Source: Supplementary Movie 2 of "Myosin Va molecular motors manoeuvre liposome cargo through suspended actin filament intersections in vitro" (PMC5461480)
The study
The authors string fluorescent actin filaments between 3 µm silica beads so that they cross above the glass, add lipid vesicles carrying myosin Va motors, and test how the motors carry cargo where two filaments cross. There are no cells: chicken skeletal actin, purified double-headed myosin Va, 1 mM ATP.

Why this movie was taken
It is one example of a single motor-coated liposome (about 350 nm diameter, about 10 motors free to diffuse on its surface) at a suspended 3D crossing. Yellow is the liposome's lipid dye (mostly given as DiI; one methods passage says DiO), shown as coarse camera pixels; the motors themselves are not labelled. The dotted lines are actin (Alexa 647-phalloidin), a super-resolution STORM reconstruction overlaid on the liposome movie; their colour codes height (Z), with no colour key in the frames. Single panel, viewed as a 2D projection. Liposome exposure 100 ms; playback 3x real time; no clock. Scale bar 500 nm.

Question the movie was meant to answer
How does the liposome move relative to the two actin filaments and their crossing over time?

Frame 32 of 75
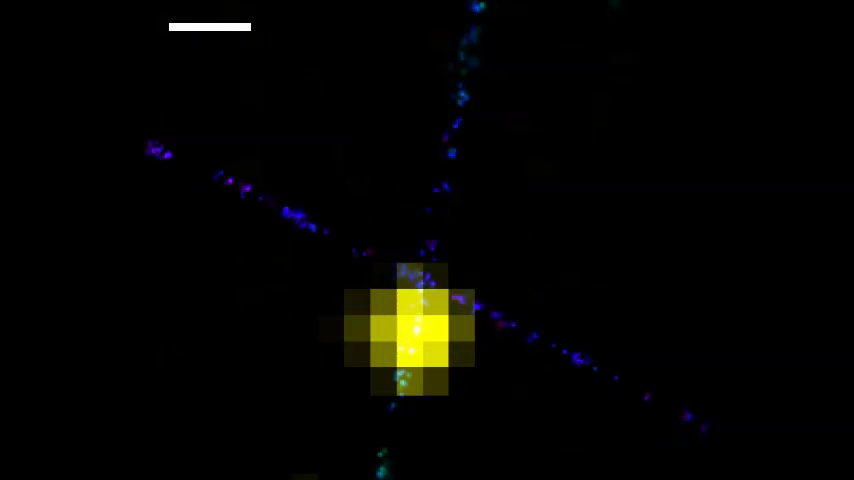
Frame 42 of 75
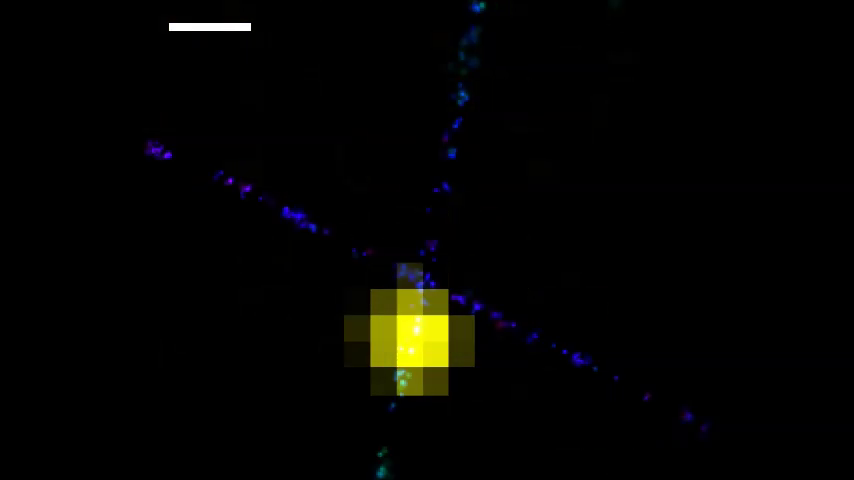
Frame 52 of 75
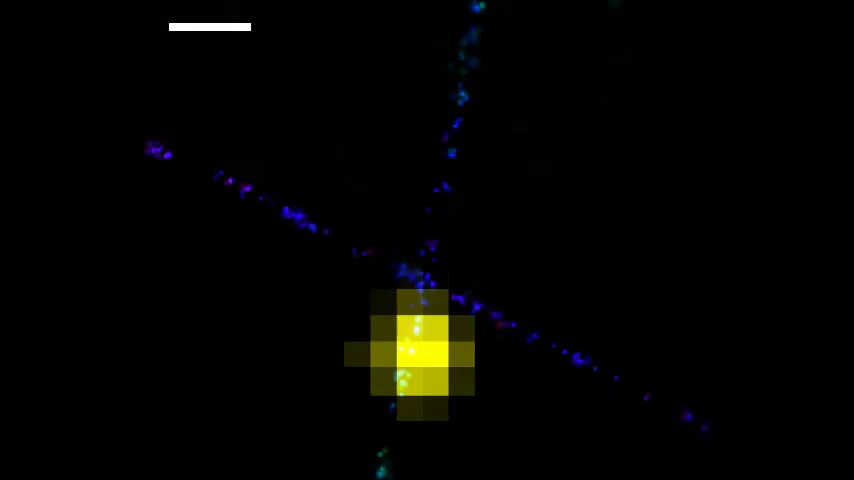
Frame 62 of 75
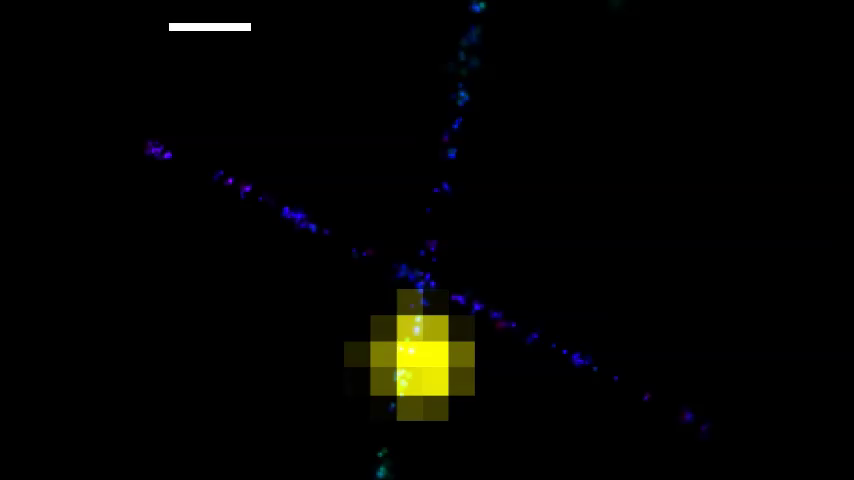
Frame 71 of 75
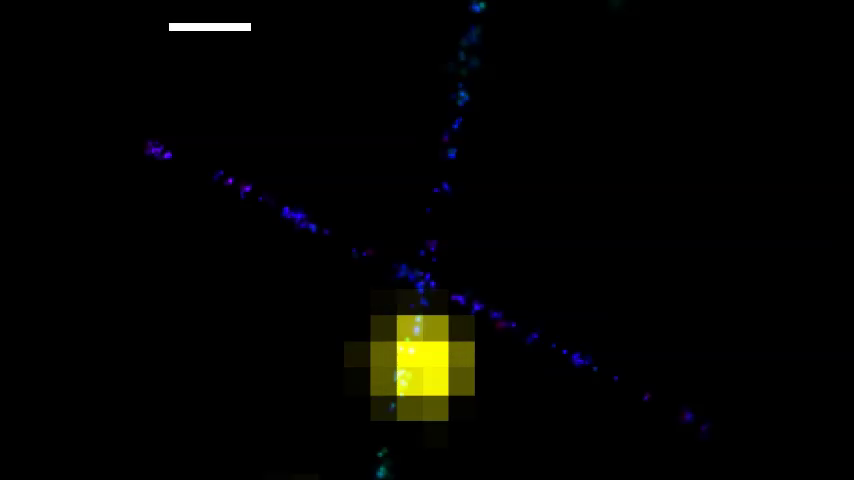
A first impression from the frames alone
The near-stall lasts far longer than the pause at the crossing and persists as the first filament moves out of reach. Seen: after a short pause at the crossing (about frames 16-20) and a quick shift onto the lower arm (20-25), the liposome almost stops for more than 40 frames. It creeps only about 175 nm while the projected gap between a 350 nm membrane and the first filament grows from about 0.1 to 0.3 µm. Known: about ten motors at 1 mM ATP should step freely on one filament, and a two-track tug-of-war needs motors within reach of both. Inference: a simple tug-of-war at the crossing does not easily explain the later hold. Possible causes are flexing suspended actin pulled along with the cargo, a pulled membrane tether, a rigor-like motor, an obstacle, or motors bound on both flanks of one track.

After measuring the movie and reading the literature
Motor-driven vesicle stalls well past its turn
In the one filmed 3D turn, a motor-coated vesicle nearly stopped for 47 frames (roughly six seconds) after leaving the crossing, until its old filament should have been out of reach, then jumped about 250 nm in two frames; the cause was not tested.

What cannot be tested comes first: there is one 3D turn movie, actin was not imaged live with the cargo, and no single-filament hold times are given. The cause of what follows is inference from one event.

A liposome carrying about ten myosin Va motors runs along one suspended actin filament, reaches a crossing and turns onto the second. The first reader said the real hold-up comes after the turn, and the pixels agree. The pause at the crossing is about six frames; the slow phase on the new filament is 47 frames, 180 nm at 4.8 nm/frame, against 79 nm/frame on approach. It is uneven: still for eleven frames, a slow advance, then nearly still for sixteen. Meanwhile the projected gap from membrane to first filament grows from 108 to 266 nm, beyond the 50 nm the paper gives a surface motor.

The ending was not in the finding. At frames 71-73 the centre jumps 157 then 94 nm, to the opposite flank of the second filament, and the spot changes shape. This looks like released strain. My preferred reading is that a link to the first filament persisted because suspended actin yields, then broke. Against it: the jump is mostly sideways, the cargo then moves only about 13 nm/frame, and the spot shows no stretching during the hold. An obstacle or opposed motors on one filament remain possible. A constant overlay error cannot explain the growing gap.

Of three other experimental movies, one, the 2D turn, stalls beyond its crossing, twice, near a short actin stub; the two straight runs do not. That favours an obstacle as much as my reading. The authors' rigid simulations also hold cargo near a crossing for about 2-4 s, so duration alone is not strange; position and ending are.

Fig. 1d is this event, rotated. Matching its panels to frames 20 and 43-44 by eye gives about 0.135 s per frame, so the hold lasts about 6 s and the figure stops in the middle of it. The paper describes turning, hesitation and tug-of-war with rigid parts, and shows stretch-and-snap for larger liposomes in 2D. I found no mention of the post-turn stall or jump. A published crossing simulation also neglects filament fluctuations; a remembered 2019 follow-up could not be found.

So: the observation is sound, and rigid tug-of-war explains it poorly, but a flexible tug-of-war or an obstacle would be ordinary. Live actin during such holds would decide.

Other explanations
1. Local obstacle, unseen actin stub or debris near the lower arm (about 0.27). For: Movie 3 stalls twice beyond its crossing near a stub; a faint tail in frames 73-75 could be a contact; slow motion after the jump. Against: nothing resolved there in the STORM overlay; the cargo still advances 180 nm, so contact is not at one fixed point.
2. Opposed or stuck motors on filament 2 alone, ending in a swing round it (about 0.17). For: offsets of +127 and -118 nm are nearly symmetrical about filament 2; speed stays low afterwards. Against: one stuck motor predicts a fixed position; runs on one filament average 423 nm/s. No single-filament hold times are available to test it.
3. Ordinary rigid tug-of-war, made to look out of reach by overlay error or an oversized liposome (about 0.13). For: about 90 nm offset while on filament 1; liposome size varies; simulated rigid tug-of-war also lasts seconds, so the duration alone is not unusual. Against: about 60 nm of error covers frame 25, but about 220 nm is needed by frame 71, and a constant shift cannot make the gap grow by 158 nm.
4. Display artefact or stage drift (about 0.03): pixels change every frame; drift correction is stated, not measured by me.

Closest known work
Nearest opened: PMC5461480 (source). Same: this event as a turn, hesitation, tug-of-war, stretch-then-snap in Supplementary Fig. 6 (2D, >350 nm, >20 motors). Left as new: in one 350 nm-class 3D event, the near-stall continues past the crossing, to beyond rigid reach, and ends in a jump.
PMC3573032 (passages opened): simulated cargo switching at crossings by tug-of-war; actin thermal fluctuations assumed negligible. The passages read give no post-switch hold.
PMC10662051 (abstract opening only): runs, pauses and reversals of vesicles with opposing motors on microtubules; no crossing.
A 2019 follow-up on liposomes in 3D actin networks is remembered but was not found; it could already report such stalls, so novelty is untested against it.

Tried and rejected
- Smooth creep: rejected; two near-flat stretches around an uneven advance.
- Repeated frames: rejected.
- Free-offset Gaussian widths were unstable; refitted with a fixed offset.
- Fitting the steep filament above and below the crossing separately moves the crossing by about 9 px (about 55 nm), too little to change the result.
- 0.1 s per frame: poorer match to the Fig. 1d stamps than about 0.135 s.
- Height from spot shape: not converted to nm, no calibration for this movie.
- Not run, tool calls used up: frame-by-frame search for jumps in the other movies and tracking of the simulations.

